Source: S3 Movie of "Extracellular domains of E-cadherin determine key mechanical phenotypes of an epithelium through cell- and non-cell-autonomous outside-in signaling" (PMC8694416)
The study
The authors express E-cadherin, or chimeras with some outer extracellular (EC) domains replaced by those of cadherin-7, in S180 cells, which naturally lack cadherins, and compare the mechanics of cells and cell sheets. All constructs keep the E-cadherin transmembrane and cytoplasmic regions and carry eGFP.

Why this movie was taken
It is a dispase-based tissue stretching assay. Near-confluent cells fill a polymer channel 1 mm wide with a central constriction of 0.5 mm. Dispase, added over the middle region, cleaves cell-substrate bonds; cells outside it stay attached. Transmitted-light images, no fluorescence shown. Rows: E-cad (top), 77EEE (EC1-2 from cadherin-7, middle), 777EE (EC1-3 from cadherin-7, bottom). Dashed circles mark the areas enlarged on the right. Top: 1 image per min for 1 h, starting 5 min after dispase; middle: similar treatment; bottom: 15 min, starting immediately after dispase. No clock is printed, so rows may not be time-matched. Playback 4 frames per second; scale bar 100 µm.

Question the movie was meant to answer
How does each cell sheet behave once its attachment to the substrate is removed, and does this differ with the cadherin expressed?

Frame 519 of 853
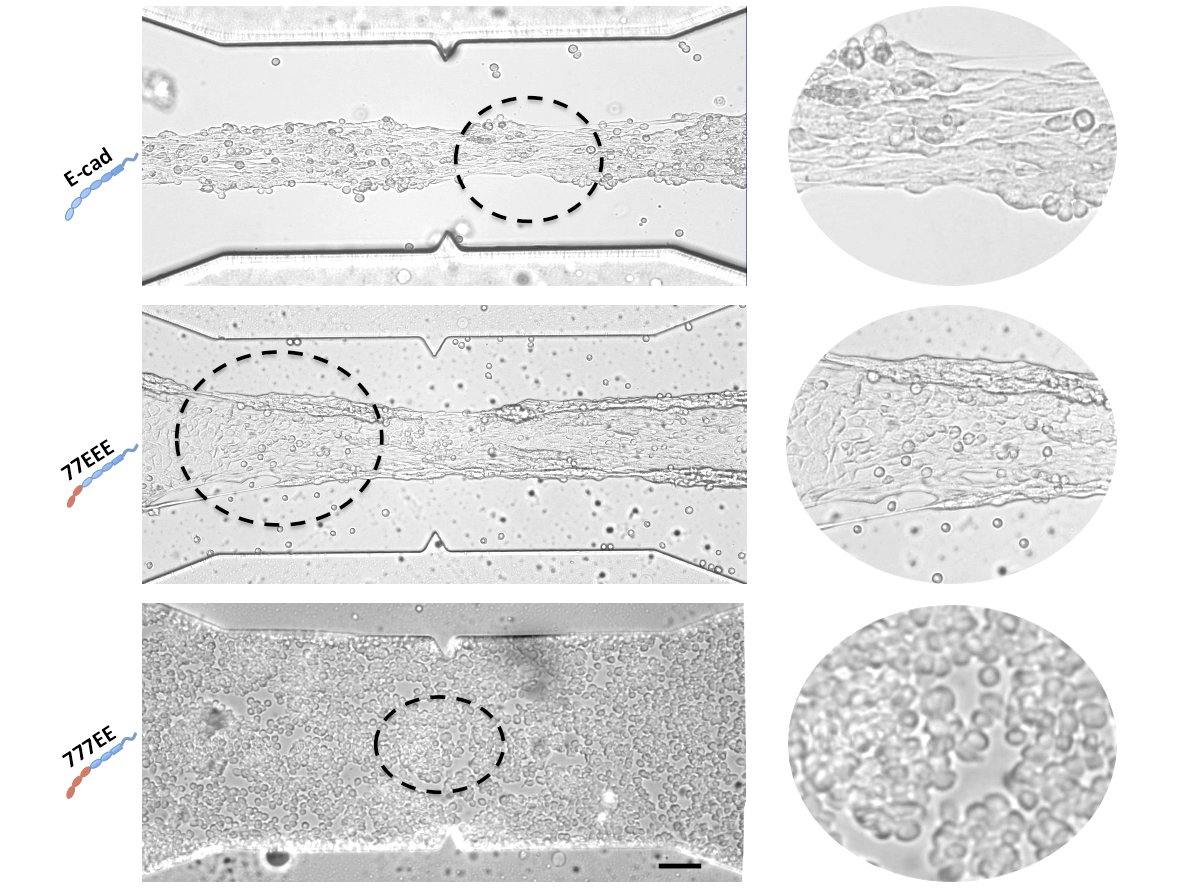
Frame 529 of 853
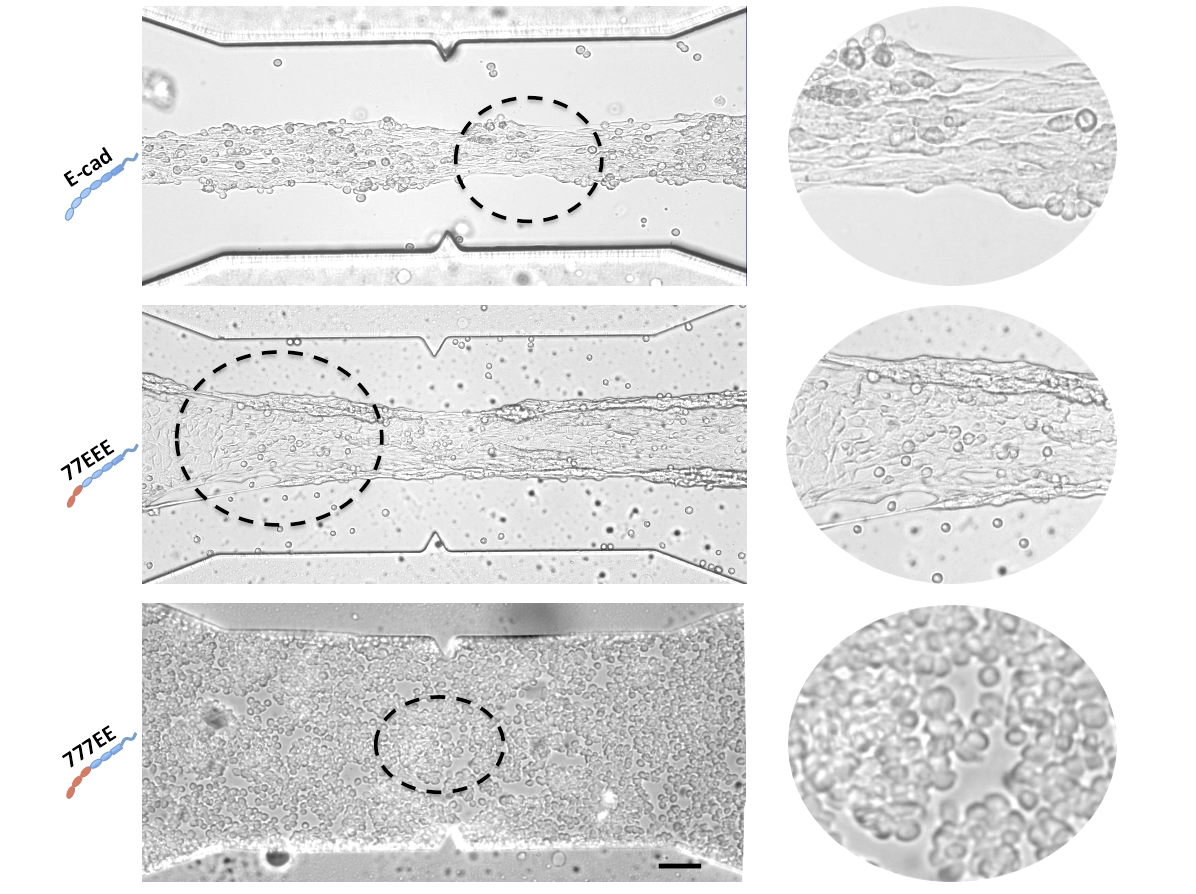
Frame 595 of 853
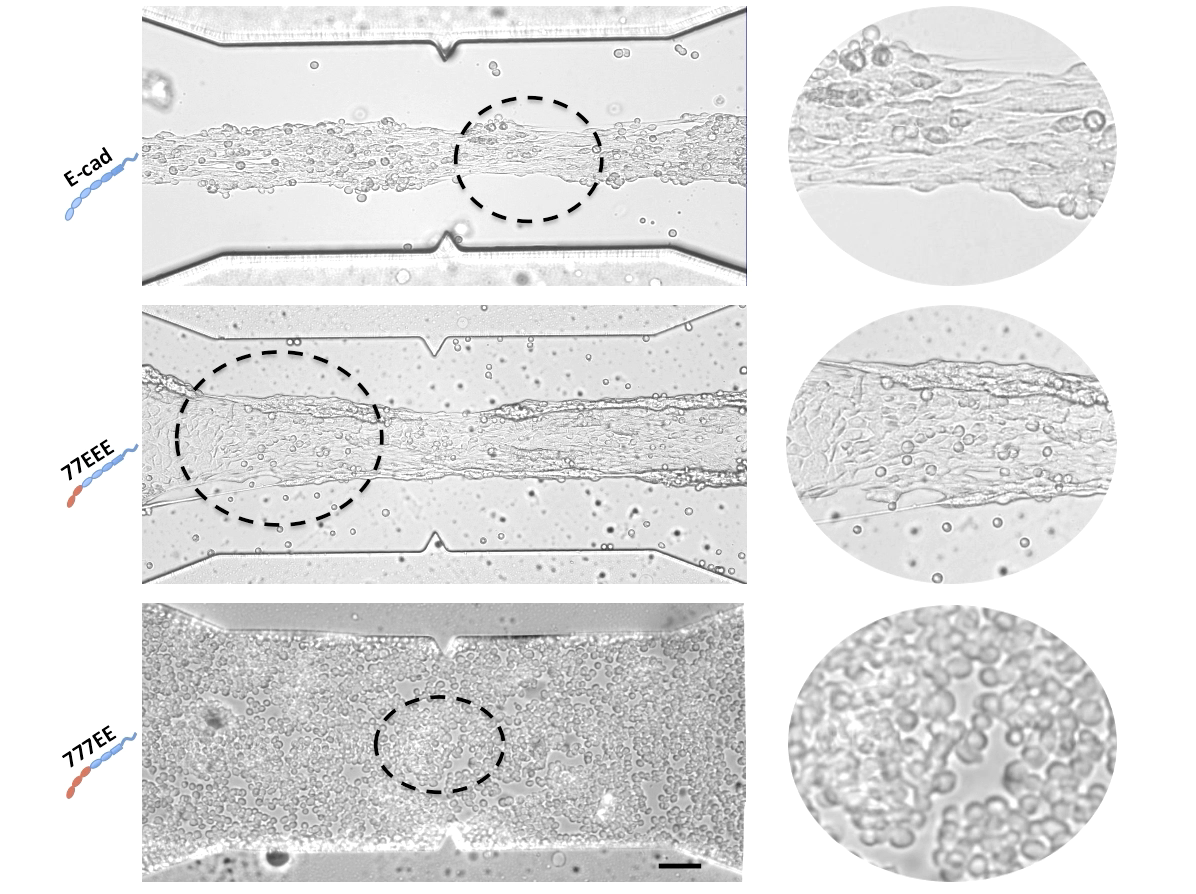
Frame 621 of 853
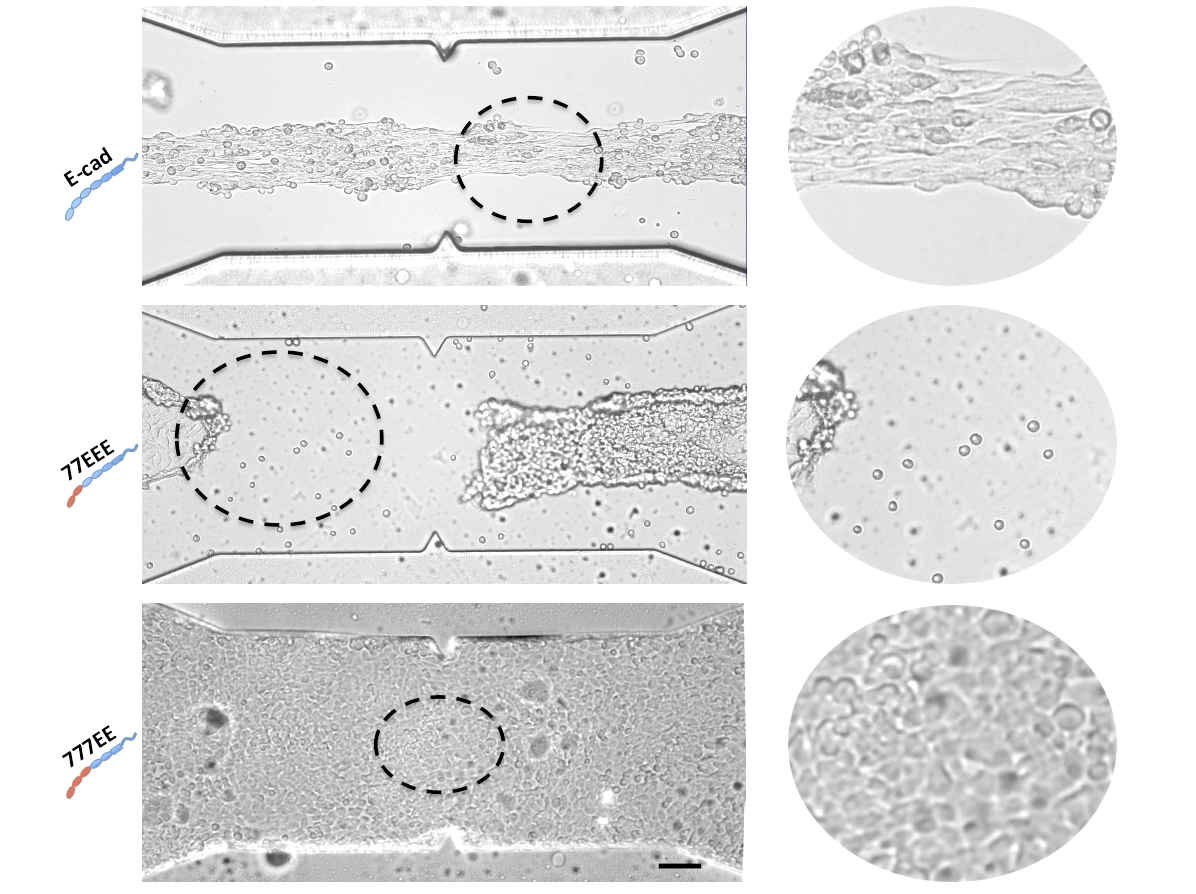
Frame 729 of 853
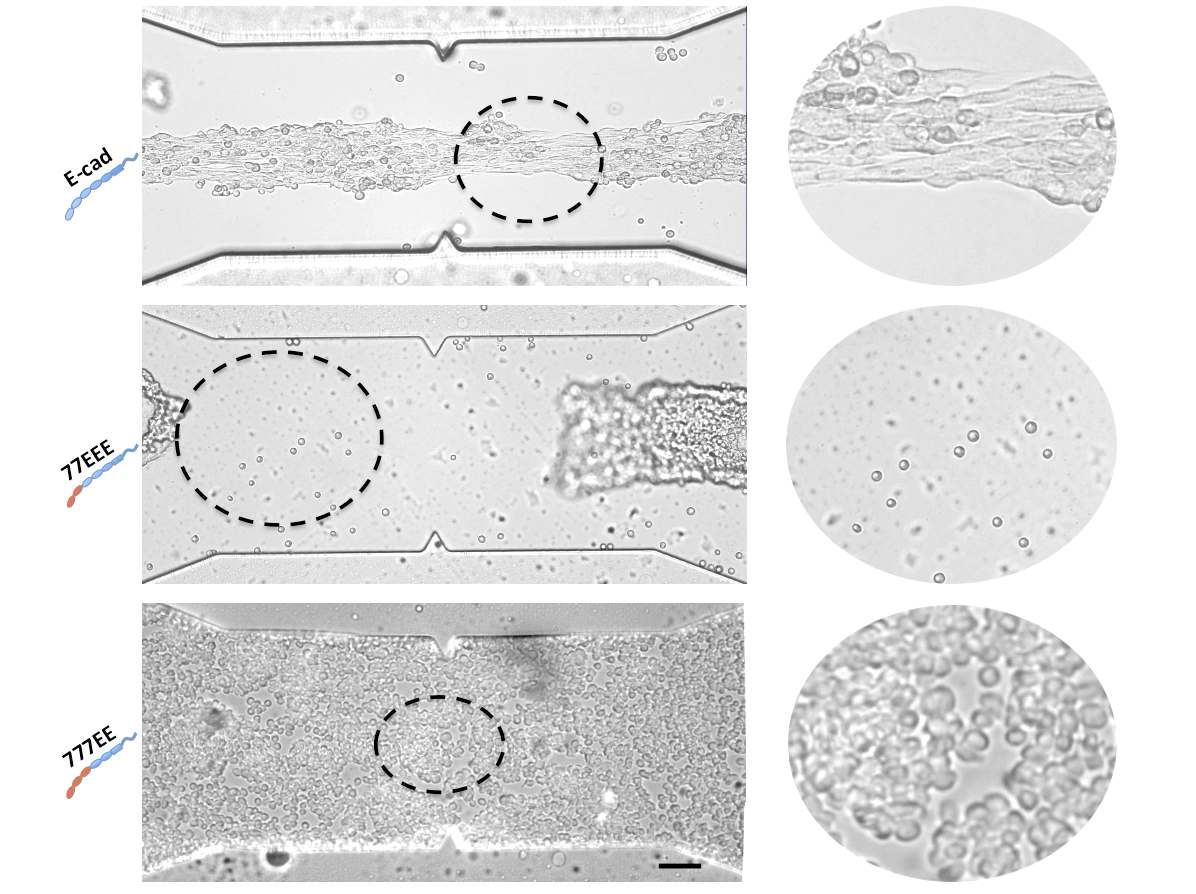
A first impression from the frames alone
The sheet tears from a margin defect beside the waist, not at the narrowest point. Frames: at 608 the lower part of the sheet has parted beside the waist, while the waist and the upper cord are still intact. Earlier notes record a taut lip at this lower margin snapping just before. Under uniform tension the narrowest section should carry the highest mean stress, so the failure site points to local flaws such as a notch, a weak contact or loss of the protective marginal cord. Inference: toughness of the 77EEE sheet may be limited by margin defects rather than by average junction strength. At 608 the enlarged view still shows an intact sheet while the main panel is torn, so the two views are not synchronous and the exact delay between lip snap and tear is uncertain.

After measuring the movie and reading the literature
Cell sheet tears from a flawed edge
In the one sheet filmed, a floating layer of cells with a hybrid adhesion protein broke about half a millimetre from its narrowest point, one image after a strip of its already split edge snapped there.

What cannot be tested comes first: there is one 77EEE sheet and one rupture, no replicate, no cut, no thickness or attachment map. Cause is therefore inferred.

What is seen is clear. A sheet of 77EEE cells, freed by dispase, pulls itself taut along a channel and parts. The main view is whole through frame 605; at 607 the lower two thirds are open while an upper strip and the waist remain; at 611 it is in two. The break begins about 0.5 mm from the notch, where the sheet is about 1.3 times wider than at the waist.

The enlarged view adds a precursor. From frame 1 a slit separates the sheet lip from a thin marginal tether. Between 577 and 595 the lip snaps and nearby sheet recoils 3-6 pixels at three of four points, against 0-1 in 9 of 9 earlier steps. The same measure detects a visible strand break in the E-cad row. The next image in that view is the half-torn sheet. The thin tether outlasts the lip, so it was not lost first.

I favour the slit as the place where this tear began (about 50%). A strong rival (about 38%) is the edge of the still-attached zone at the mouth of the neck. Cells just left of the break moved at most 2 px along the channel throughout and the far left stayed still at rupture. But along-channel motion is small further right too, so no clean boundary was found. Chance is possible: the slit spans about a fifth of the visible lower margin.

The wider idea, that margin flaws rather than junction strength limit 77EEE sheets, is untested, and counts speak against flaws being enough. An E-cad edge strand broke and smoothed over (1 of 1), and a K14E slit narrowed without tearing (1 of 1). In EE7EE a strand over a hole parted in a sheet full of holes. A difference in flaw tolerance is only a lead; the paper's higher cortical tension and weaker adhesion for 77EEE could explain it.

The paper pictures this half-torn sheet in Fig 5e, but describes only early snapping and names the constriction as vulnerable. Edge-first cracking is already reported in stretched MDCK monolayers, though contractility-driven cracks there began in the bulk (PMC11525174). What remains new is one ordered example: slit, lip snap, margin tear.

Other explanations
(a) Edge of the still-attached zone or mouth of the neck, about 38%. The lip break lies at the wall corner (x about 215). Patches at main x 201-227 moved at most 2 px along and 4 px across over frames 3-577 (chained tracking, minimum NCC 0.68-0.80), as if still attached. They still read 0 px at x=164 when the sheet had parted (NCC 0.72-0.74). Cell texture changes from about 120 to 165-180 degrees across x 211-230 (coherence 0.2-0.4). Against its being clean: along-channel movement is also near 0 at x 301-346, so the along-channel motion does not mark a boundary; across-channel motion does grow (up to 10-15 px, but NCC 0.35-0.69). This rival may also explain the slit itself. (b) Chance site unrelated to the slit, 8%. (c) Mean stress may not be highest at the waist, since thickness is unseen; compatible with either reading and not excluded. (d) Splice or display artefact, under 2%: both panels and Fig 5e show the tear; the panel offset affects timing only. (e) Local enzyme weakening of contacts, about 2%, not testable.

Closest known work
PMC11525174 (opened, passages read), Rupture strength of living cell monolayers, 2024. Same: in stretched suspended monolayers most cracks first appear at free edges, where cells are very elongated, and run along cell-cell junctions. Differs: MDCK, motor-driven stretch at 1%/s, no cadherin chimera; with contractility raised by calyculin all cracks formed in the bulk, unlike this self-stretched sheet. PMC8694416 (source, opened): pictures the same event, does not discuss the site. PMC8878461 (opening of abstract only): dispase fragment assay, no rupture site. What is left as new: one example of a margin slit, lip snap and margin tear in order, in a self-stretched 77EEE sheet. The other searches were mostly off topic, so absence from print is not established.

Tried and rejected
Texture-threshold width segmentation failed (debris merged with the sheet), replaced by edge tracing. Patch tracking at main x=180 rejected because the dashed overlay fixes the match. Tracking across the rupture gave no valid match (NCC 0.3-0.4), so no crack speed. Splice explanation rejected. Attachment-edge test: supports a still left side but gives no clean boundary, so it neither removes nor proves that rival. The first reader's 'marginal cord' at this place is only a thin tether, and it outlasts the lip by one image, so loss of a protective cord did not come first.

